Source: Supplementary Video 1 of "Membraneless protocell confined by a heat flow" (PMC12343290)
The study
The authors put a purified transcription-translation mix (PURExpress: E. coli translation machinery, T7 RNA polymerase, tRNAs, amino acids, nucleotides, salts) into thin, water-filled chambers and test what a temperature difference across the gap does to its molecules and its activity. There are no living cells.

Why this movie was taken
It is a representative example of the mix diluted to one third of its normal concentration, with a linear DNA template encoding superfolder GFP (sfGFP), kept for 16 h with a 27-40 °C difference across the chamber thickness (standard gap 170 µm). A companion movie shows the same diluted mix at a uniform 37 °C. Single greyscale panel; brightness reports sfGFP fluorescence. The chamber is upright, with its top and bottom as in the image. The printed clock (hours:minutes) runs from 02:38 to 16:09 in the usable frames. Scale bar 1 mm; whether it also applies vertically is unsure, as the image may be rescaled. The horizontal bands and dark shapes are not explained.

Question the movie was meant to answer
Does sfGFP fluorescence change in the diluted mix under a temperature difference and, if so, where and when?

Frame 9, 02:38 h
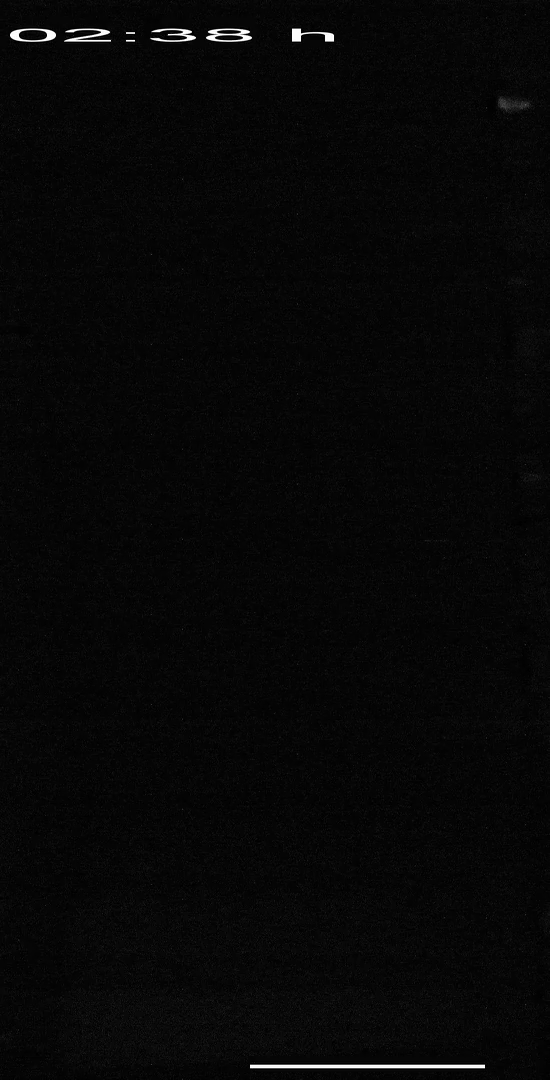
The chamber holds the working parts of E. coli gene expression without any cell. T7 RNA polymerase copies the linear DNA into mRNA, ribosomes translate that mRNA using charged tRNAs and nucleotide energy, and the sfGFP chain must then fold and oxidise its chromophore before it fluoresces. Brightness therefore reports mature sfGFP and lags behind synthesis. At one third of normal concentration, the components meet less often, and because many steps need several of them together, output probably falls more than threefold.

The temperature difference may counter this. In other thin, heated chambers, warm fluid rises and cool fluid sinks while thermophoresis pushes many solutes toward the cold side, so the downward flow collects them at the bottom (PMC5711904). Collection grows with charge, but gaps above about 150 µm suit small, fast-diffusing molecules best, and slow, large ones may need days to reach their full gradient. The experiment asks whether this can revive expression.

By 02:38 a faint glow of mature sfGFP has appeared near the floor, while most of the chamber shows none above noise. The floor matched the rest of the chamber at 01:19 and pulled away between about 01:40 and 02:00, so the glow is new signal and cannot be a fixed uneven background. It was made there or carried there. The compact bright spots along one side are unexplained and cannot be read as expression.

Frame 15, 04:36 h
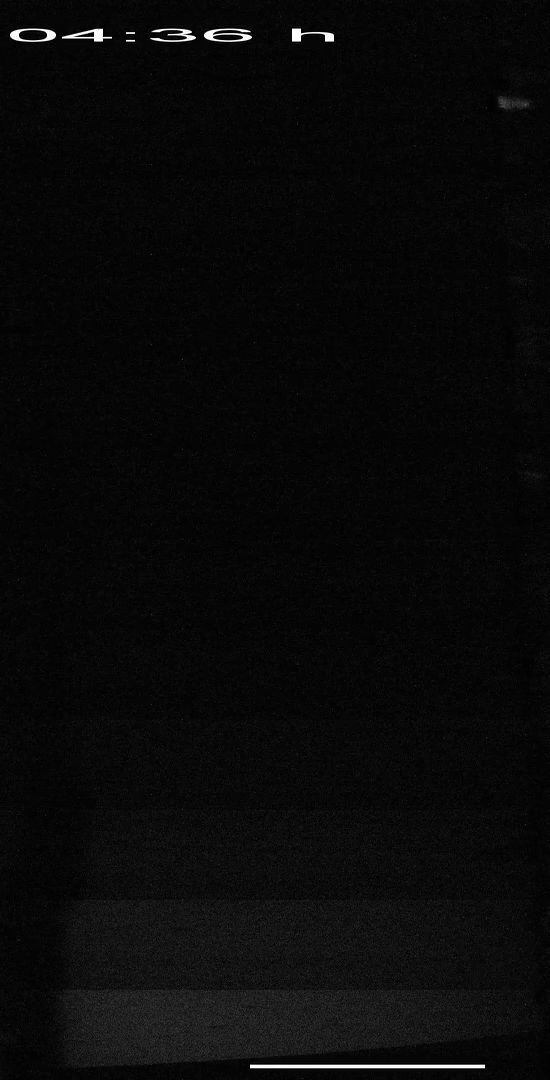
The diluted mix now contains clearly detectable mature sfGFP, concentrated at the chamber floor, and its gain is accelerating. The floor signal above background is about six times that at 02:38, and the amount added every 20 minutes has roughly tripled. The signal fades upward, while the upper half remains near background; the compact side spots, which have not grown in step, still look unrelated to expression.

Transcription and translation have probably started where heat flow gathers the reaction's components. An accelerating start would fit mRNA building up, components still being collected, and newly made chains waiting to mature; the movie cannot separate these. Settling of sfGFP made throughout the chamber could also contribute, since the protein can itself be carried and trapped, but a chamber-wide source would be expected to leave some signal higher up, and none is clear.

The real profile is probably smooth: free sfGFP would diffuse across such sharp, level steps within minutes, so the bands more likely come from joined image fields.

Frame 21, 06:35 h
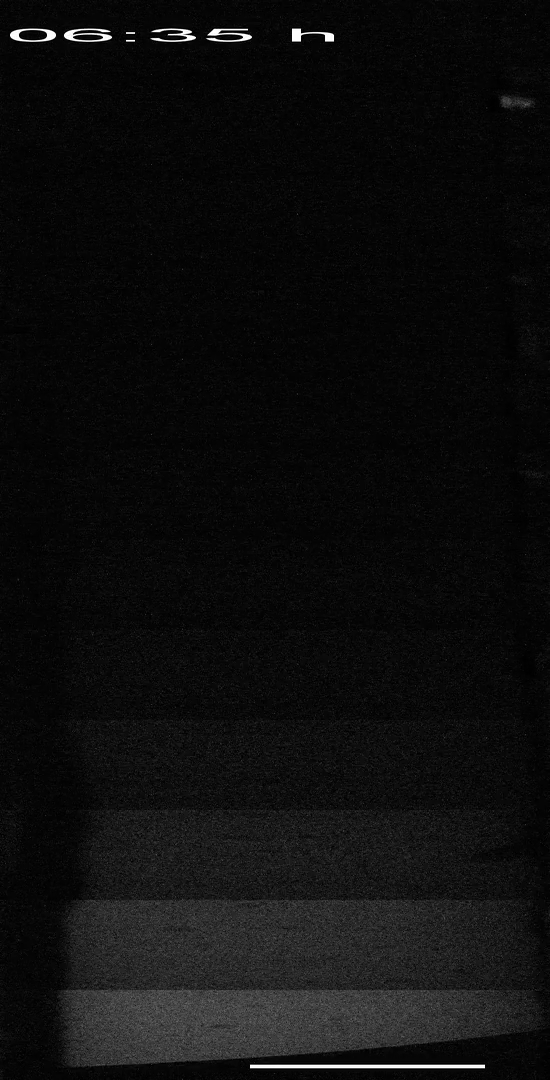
The lower part of the chamber keeps gaining mature sfGFP, now at a steady rate. The floor signal above background is about two and a half times that at 04:36, with nearly the same amount added in every image and no burst or plateau. The early acceleration has therefore ended at the floor, although the levels above it are still speeding up. Signal also rises above noise farther up, reaching about mid-height, while the upper half stays near background. Because every lower level brightens and the floor stays brightest, this apparent spread probably reflects mainly a growing, floor-weighted pool crossing the detection limit, though upward diffusion of sfGFP may add to it.

Bulk PURE reactions without feeding usually stay active for only a few hours (PMC11744927), as energy and building blocks run down. Continued growth here suggests that expression persists, perhaps because flow brings fresh small molecules to the working machinery and carries waste away. Slow chromophore maturation or late collection of sfGFP from above could also contribute; protein too dilute to detect there could leave unseen.

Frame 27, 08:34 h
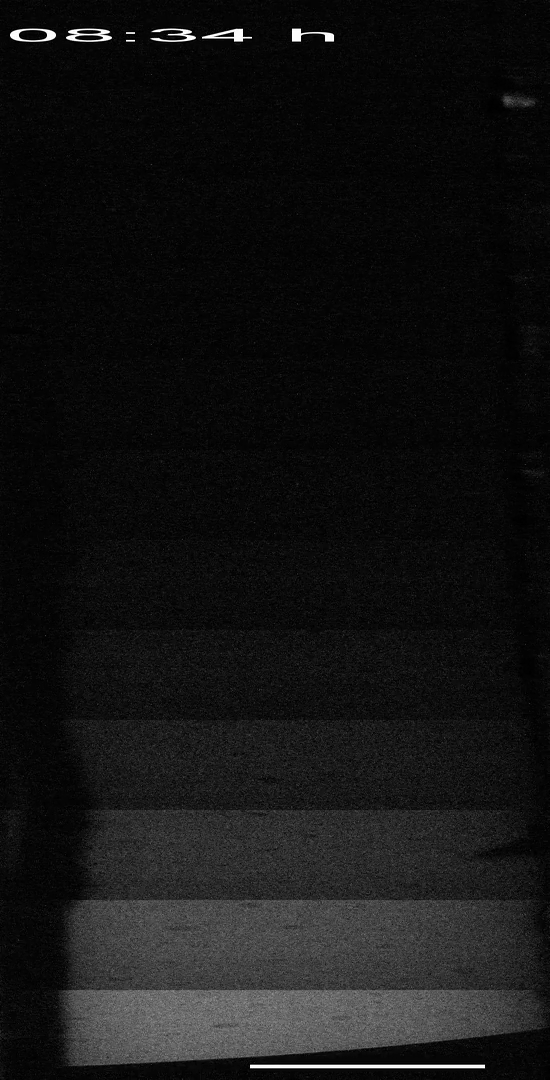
The diluted mix is still accumulating mature sfGFP more than eight hours in. The floor pool has gained roughly three-fifths since 06:35, climbing steadily without a jump. That is a smaller fold change than before but a closely similar added amount, so sfGFP supply has not slowed; summed over the chamber, the gain is larger than in the previous two hours. Continued translation is the simplest source, although late maturation or delivery of sfGFP from above remain possible.

The lower levels keep their order but do not brighten in proportion: the floor gains about 1.6-fold, the level just above 1.7-fold and levels near mid-height well over twofold. Detectable sfGFP now reaches just above mid-height; the top stays near background. The decline with height is close to exponential, as it is at steady state in comparable 170 µm heated chambers (PMC10990939), but its length is growing. If sfGFP were made evenly and then collected, the gradient should steepen with time. A gradient that stretches upward instead fits supply weighted toward the floor with slower upward mixing, though synthesis spreading upward would look the same.

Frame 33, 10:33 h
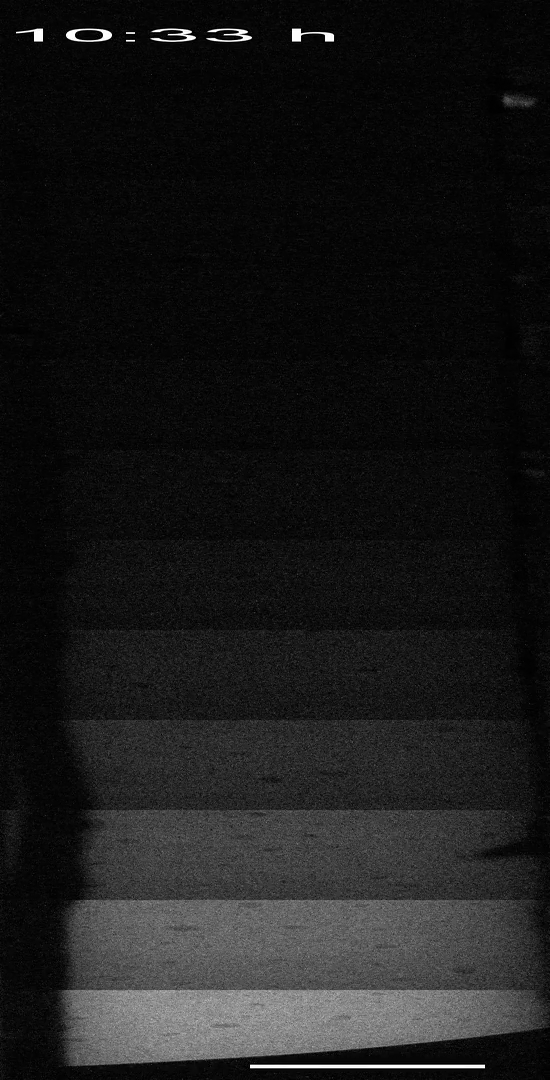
The floor pool of mature sfGFP is still growing after ten hours, with no plateau. It has gained just over a third since 08:34, in small, even steps, adding nearly as much as in the previous interval. The levels above rise by a larger fraction the higher they lie, from about two-fifths just above the floor to around four-fifths near mid-height, and faint signal now reaches almost two-thirds of the way up. Summed over the chamber, supply is the fastest so far, so the slightly smaller gain at the floor need not mean weaker translation. The gradient continues to flatten, as expected if diffusion and convective mixing carry some sfGFP upward, though some synthesis higher up would look the same.

Late maturation now seems a weak explanation: sfGFP normally matures within tens of minutes, so hours of steady gain more likely require ongoing translation or delivery, unless oxygen is limiting. Long-lived translation need not mean that flow is feeding the ribosomes. A diluted, partly cool mix may simply spend its nucleotides and energy reserve slowly, a possibility the uniform 37 °C movie can only partly test.

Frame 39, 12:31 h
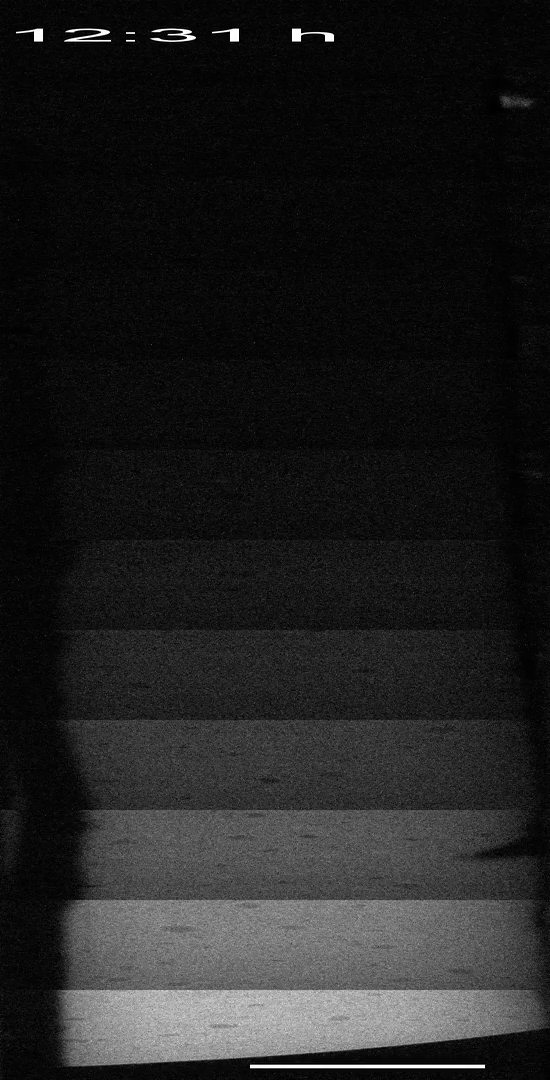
The diluted mix is still adding mature sfGFP after twelve hours, and supply to the chamber as a whole has hardly slowed. The floor pool has gained roughly a quarter since 10:33, in small even steps, adding about a tenth less than in the previous interval. The levels above brighten by a larger fraction the higher they lie, up to about three-fifths near and just above mid-height, and none dims. Their growth nearly makes up for the easing at the floor, so sfGFP is being redistributed or made farther up rather than supply failing. Dwindling nucleotides or energy, or accumulating by-products, could be starting to slow translation near the floor, though the change is still small.

Existing sfGFP sinking from the upper half would have to come from a reserve too faint to detect, yet the lower levels together have gained far more than such a reserve could plausibly hold, if display brightness is linear and little of the chamber lies outside view. The upper half is in fact brightening too. Ongoing synthesis is therefore the better explanation. Some could occur higher up, so its exact site remains open.

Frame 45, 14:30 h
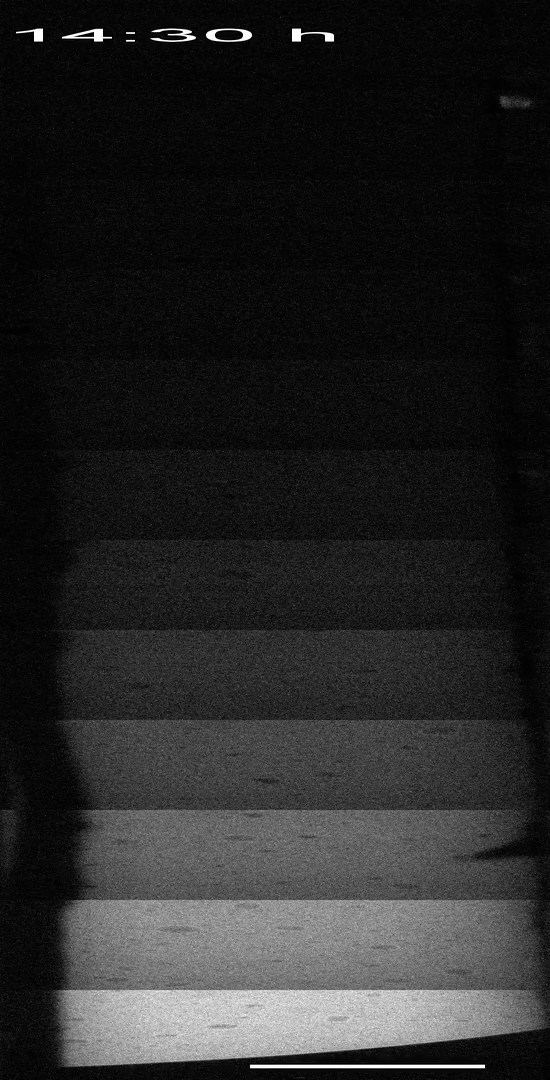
The diluted mix is still gaining mature sfGFP, but supply near the floor is now slowing. The floor pool has risen by about 15% since 12:31, adding roughly three quarters of the previous interval's amount, without a sudden stop. The next levels up slow similarly, although they are only now as bright as the floor was when it grew at full rate, so the display limit is an unlikely cause. Around mid-height and above, sfGFP is still added as fast as before. Summed over the chamber, the gain is down by only about 15%.

Brightness reports supply minus loss. sfGFP is very stable and purified mixes contain little protease, so degradation is probably minor, although photobleaching from repeated imaging could offset some gain, and upward mixing could move some sfGFP off the floor. Weaker translation in the lower chamber is probably part of the cause. Feeding keeps PURE active for days in other work (PMC11744927), so spent energy and building blocks are likelier than worn-out ribosomes. Heat flow can also concentrate doubly charged phosphate at the floor (PMC5711904), which might slow translation there first.

If flow does exchange small molecules, it can only draw on this chamber's finite stock unless fresh solution enters, and none is described.

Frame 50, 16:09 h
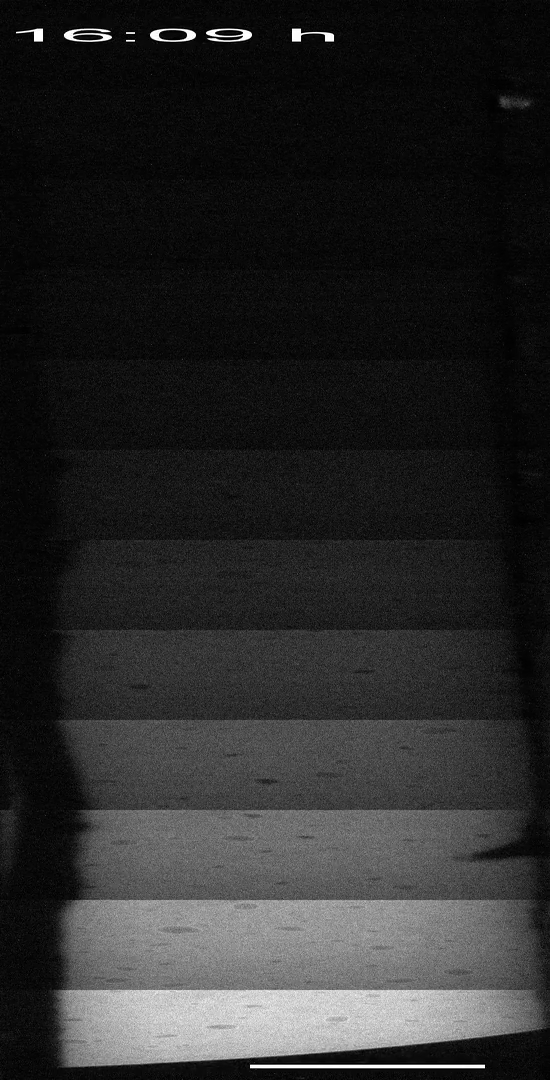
The lower chamber has nearly stopped gaining mature sfGFP, while the middle and upper levels are still filling. Since 14:30 the floor pool and the level just above have brightened by only about 4%, less than half the previous rate. Around mid-height the gain is about 15% and runs at roughly three quarters of its former pace or more; these dim levels are judged allowing for a slight background rise in the last image. Summed over the chamber, supply runs at about three fifths of the previous interval's rate, or half its peak. Expression is therefore probably weakening rather than finished, most clearly near the floor, though bleaching could hide some synthesis where sfGFP is most concentrated.

The floor-weighted gradient remains but keeps flattening. That fits upward mixing as local supply fades, or synthesis continuing higher up where energy and nucleotides last longer. Diffusion alone would need many hours to even out several millimetres, so a remaining gradient does not prove continued trapping.

Overall, sfGFP appeared first at the floor, rose steadily there for hours, then levelled off from the bottom upward. The companion mix at a uniform 37 °C shows no such rise over the same 16 h, so this expression depends on the heated, non-uniform condition, although a single pair cannot tell heat flow from the lower mean temperature.

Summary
Purified E. coli translation machinery and T7 RNA polymerase make sfGFP from linear DNA, here diluted threefold and held under a 27-40 °C difference. Mature sfGFP first rose out of background at the chamber floor between about 01:40 and 02:00. Its gain accelerated until about 04:30, then stayed nearly constant at the floor to about 11 h. The floor then slowed, adding about three quarters as much by 14:30 as in the two hours before, and little after that. The floor stayed brightest throughout, while signal became detectable progressively higher, eventually well above mid-height. Middle and upper levels were still gaining at 16:09, so chamber-wide supply had fallen only to about half its peak.

Hours of gain without a comparable visible reserve above point to ongoing transcription and translation. The near-exponential, floor-weighted gradient fits convection and thermophoresis collecting solutes, known from other heated chambers (PMC5711904, PMC10990939), against diffusion and mixing. This could bring reaction components together and also trap the product. Slowing probably reflects exhausted energy or building blocks, perhaps with phosphate concentrated at the floor; photobleaching and upward mixing may contribute.

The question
Yes, sfGFP fluorescence changes: it rises strongly, first and most at the chamber floor and progressively less with height, while the top stays near background. Comparing 02:38 with 06:35, 10:33 and 12:31 shows the increase; 14:30 and 16:09 show the slowdown, which begins in the lower chamber.

The companion movie of the same diluted mix at a uniform 37 °C stays at background for the whole 16 h, apart from a few small fixed spots. Expression therefore depended on the heated, non-uniform condition in this pair. The pair does not show which part matters: gathered DNA and machinery, exchanged small molecules, or the cooler mean temperature. Accumulated sfGFP also does not mark exactly where ribosomes made it. The sharp bands are probably joined image fields, so the exact gradient is uncertain.

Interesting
1. Expression apparently lasts more than twelve hours, whereas PURE without feeding usually works for a few hours (PMC11744927). Flow may exchange small molecules, or the diluted, partly cool mix may spend energy slowly. I am fairly sure of the long gain, unsure of its cause. Uniform controls at several temperatures and dilutions, with ATP and phosphate measurements, would help.

2. The gradient flattens: its decay length grows by about 60% from 06:35 to 16:09, and the floor slows while levels around mid-height keep gaining. sfGFP made evenly and then collected should instead give a steepening gradient, so supply was probably weighted toward the floor at first. Upward mixing, synthesis spreading upward or salt changes weakening the trap could explain the stretch. Confidence in the flattening is high, in its cause low. Injecting purified sfGFP without DNA, alongside labelled ribosomes, would separate transport from synthesis.

3. Small dark specks are detectable from about 05:00 to 06:00, as soon as sfGFP is bright enough to reveal them, and stay in place to 16:09. They remove a nearly constant share of the local signal, roughly an eighth, so they probably shade or displace the fluorescent solution and do not grow with expression. Deposits, bubbles or debris are all possible. Confidence in a biochemical origin is low. Brightfield imaging, staining and a mix-free chamber could test it.

